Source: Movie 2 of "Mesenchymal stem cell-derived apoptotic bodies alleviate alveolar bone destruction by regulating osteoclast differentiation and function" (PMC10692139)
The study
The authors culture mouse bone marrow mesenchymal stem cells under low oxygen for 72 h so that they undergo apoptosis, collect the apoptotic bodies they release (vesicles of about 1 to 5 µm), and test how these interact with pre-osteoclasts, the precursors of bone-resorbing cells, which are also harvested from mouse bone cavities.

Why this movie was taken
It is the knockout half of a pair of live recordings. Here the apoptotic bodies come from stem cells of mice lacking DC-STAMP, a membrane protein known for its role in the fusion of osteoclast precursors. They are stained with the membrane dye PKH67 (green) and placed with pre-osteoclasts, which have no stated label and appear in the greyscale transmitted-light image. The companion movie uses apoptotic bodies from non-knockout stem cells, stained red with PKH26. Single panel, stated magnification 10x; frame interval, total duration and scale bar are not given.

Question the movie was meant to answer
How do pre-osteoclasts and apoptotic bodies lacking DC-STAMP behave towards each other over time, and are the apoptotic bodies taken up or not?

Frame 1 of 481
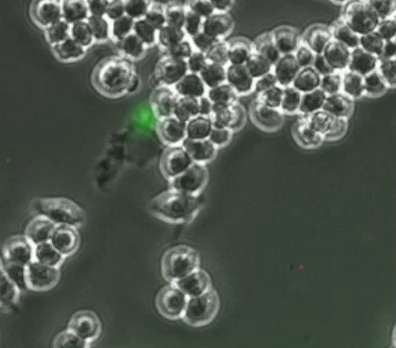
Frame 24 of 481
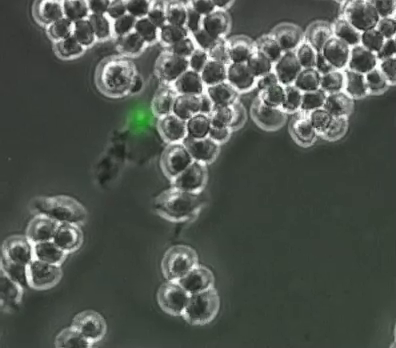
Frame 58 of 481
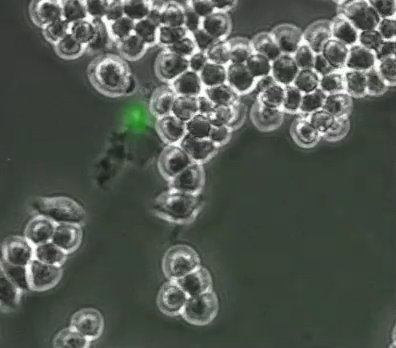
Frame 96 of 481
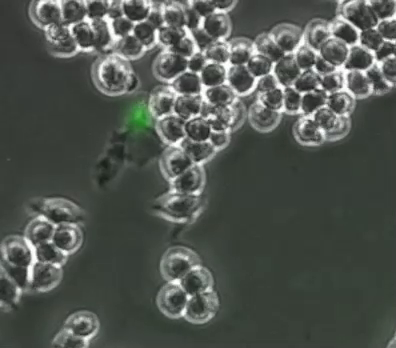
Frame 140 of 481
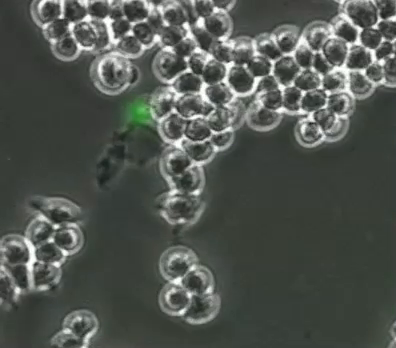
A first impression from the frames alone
The labelled body sits on the upstream side of the sheet, so flow may pin it there without adhesion. Seen: free particles all travel in roughly the same direction. These are a sharp second-channel speck at frames 1-14, a blurred second-channel particle at about 240-322, and the small PKH67 particle at about 398-439. That direction runs from the side of the field where the main body lies toward and past the sheet, so the body is on the sheet's upstream face. Inference: slow flow could press it against the sheet, solitary cell and debris, and small changes in flow or cell shape could produce the repeated approach and release. The earlier notes treated restraint as weak adhesion or confinement but did not use the flow direction. It matters because retention at a cell margin, here or in the companion movie, could then be a hydrodynamic effect rather than recognition.

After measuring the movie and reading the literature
Loose vesicles share one drift; pinning unproven
All eight loose fluorescent particles that could be followed in the normal and knockout movies drift the same way across the dish, so the medium is probably moving, but whether that movement holds the main knockout vesicle beside the cells cannot be told from these films.

The experiments that would decide the question, stopping the flow, reversing it, or adding inert beads, cannot be run on these files. What follows is therefore a confirmed observation with an undecided cause.

Loose particles do share one heading. After setting aside repeated frames (about 100 distinct images), 3 of 3 in the knockout movie and 5 of 5 in the companion go right and up, one of the former on only two positions. Fixed debris stays put within half a pixel, so the stage is not moving. A current in the medium is the natural inference; its cause is unknown. The single large knockout body sits on the sheet's upstream flank for the whole film.

Does flow hold it there? The evidence is divided. Against: the body's centre is more than 14 pixels from the sheet margin in 82 of 100 images, with a half-width near 10, and it wanders about equally along and across the drift. Two of two sharp particles that met a cell edge went on, though perhaps above the cells. For: the later-captured wild-type body lingered about 15 images at an upstream face before moving on.

Several of my own tests turned out not to discriminate. The body's upstream excursion is no larger than shuffled steps produce. Its apparent coupling to the margin vanished after jitter correction. Its lack of coupling to free particles (r=-0.14, n=9; r=0.01, n=18) is what a pinned body would also show, and the test misses modest coupling. I therefore rate pinning at 30%, and confinement by shelter, settling or weak attachment as somewhat likelier. Local flow is unmeasured.

The drift does bear on how the movies are read. The wild-type body shown as engulfed travels with it before lodging in a crevice, so its approach need not be targeting. Yet an earlier particle met the same crevice and left, so arrival alone is not retention. The two main bodies also differ in apparent width, 20-22 against 10-15 pixels, partly through defocus. With one body per film, no wider claim about DC-STAMP follows.

The text, supplement and figures I examined (2, 7, 8, S3, S5) do not report the drift; siRNA and fixed-cell uptake images are separate evidence for DC-STAMP. That flow and settling alter particle delivery and uptake is already known, and one chamber study found capture downstream. What is left is a new instance of a known confound.

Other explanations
1. Flow pinning without adhesion (30%). FOR: upstream flank (1 of 1 body); the later-captured wild-type body lingered about 15 images at an upstream face. AGAINST: usual clearance from the margin, isotropic spread; two of two sharp particles that met a cell edge, one green in Movie 2 and one red in Movie 1, went on, though their height is unknown. NEUTRAL: no step coupling to free particles (green r=-0.14, p=0.73, n=9; red r=0.01, p=0.98, n=18). A pinned body would also not respond, and injected coupling of 20% gave only r=0.42, so this test is weak.
2. Weak adhesion or tether (35%, overlapping). FOR: confinement. AGAINST: body steps do not follow margin steps once jitter is removed (r=0.15, p=0.17); no tether visible.
3. Large or settled body (30%, overlapping). FOR: FWHM 20-22 px versus 7-10 px free green and 10-15 px wild-type body. AGAINST: defocus inflates width.
4. Recognition and rejection by the cells (10%). FOR: not engulfed. AGAINST: n=1, no specific cell response.
5. Stage motion or repeated frames: excluded for the drift.

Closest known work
PMC4362322 (opened, passages), nearest: fluid motion and settling change delivery and uptake of particles by cells, and ignoring them can mislead, especially for big particles. Same: transport as a confound in uptake assays. Differs: imposed flow, nanoparticles, endothelial cells.
PMC3281875 (opened, passages): flow around adherent cells affects capture; capture was on the downstream side, which goes against an upstream rule. Differs: imposed shear, tumour cells and neutrophils.
PMC4669715 (opened, passages): tethering of apoptotic cells promotes ingestion. Differs: no flow.
PMC8911762, PMC6445139 (not opened, abstracts): sedimentation in gold-particle uptake; engineered flow trapping.
PMC10692139: source paper (opened in part).
Left as new: only that this particular movie pair contains a common drift that the paper does not report.

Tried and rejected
Withdrawn: the upstream excursion as evidence against pinning. It is 7.7 px after jitter correction, varies from 3.6 to 10.7 px with the assumed axis, and shuffled steps typically give larger upstream runs (13.6 px versus 8.1 observed), so it is within ordinary wandering. Withdrawn: r=0.31 between body and margin steps; it falls to 0.15, p=0.17, after jitter correction. Withdrawn: lack of response during particle passage as evidence against pinning. Against simple following of neighbours: body x versus solitary-cell x r=-0.38, p=0.01, unexplained; body y versus its lower edge r=0.13, p=0.27; body x versus margin 0.40, p=0.23. First row-wise gap measure had outliers and was replaced. Faint static green in Movie 1's sheet, (149,323): vesicle or autofluorescence, unresolved.

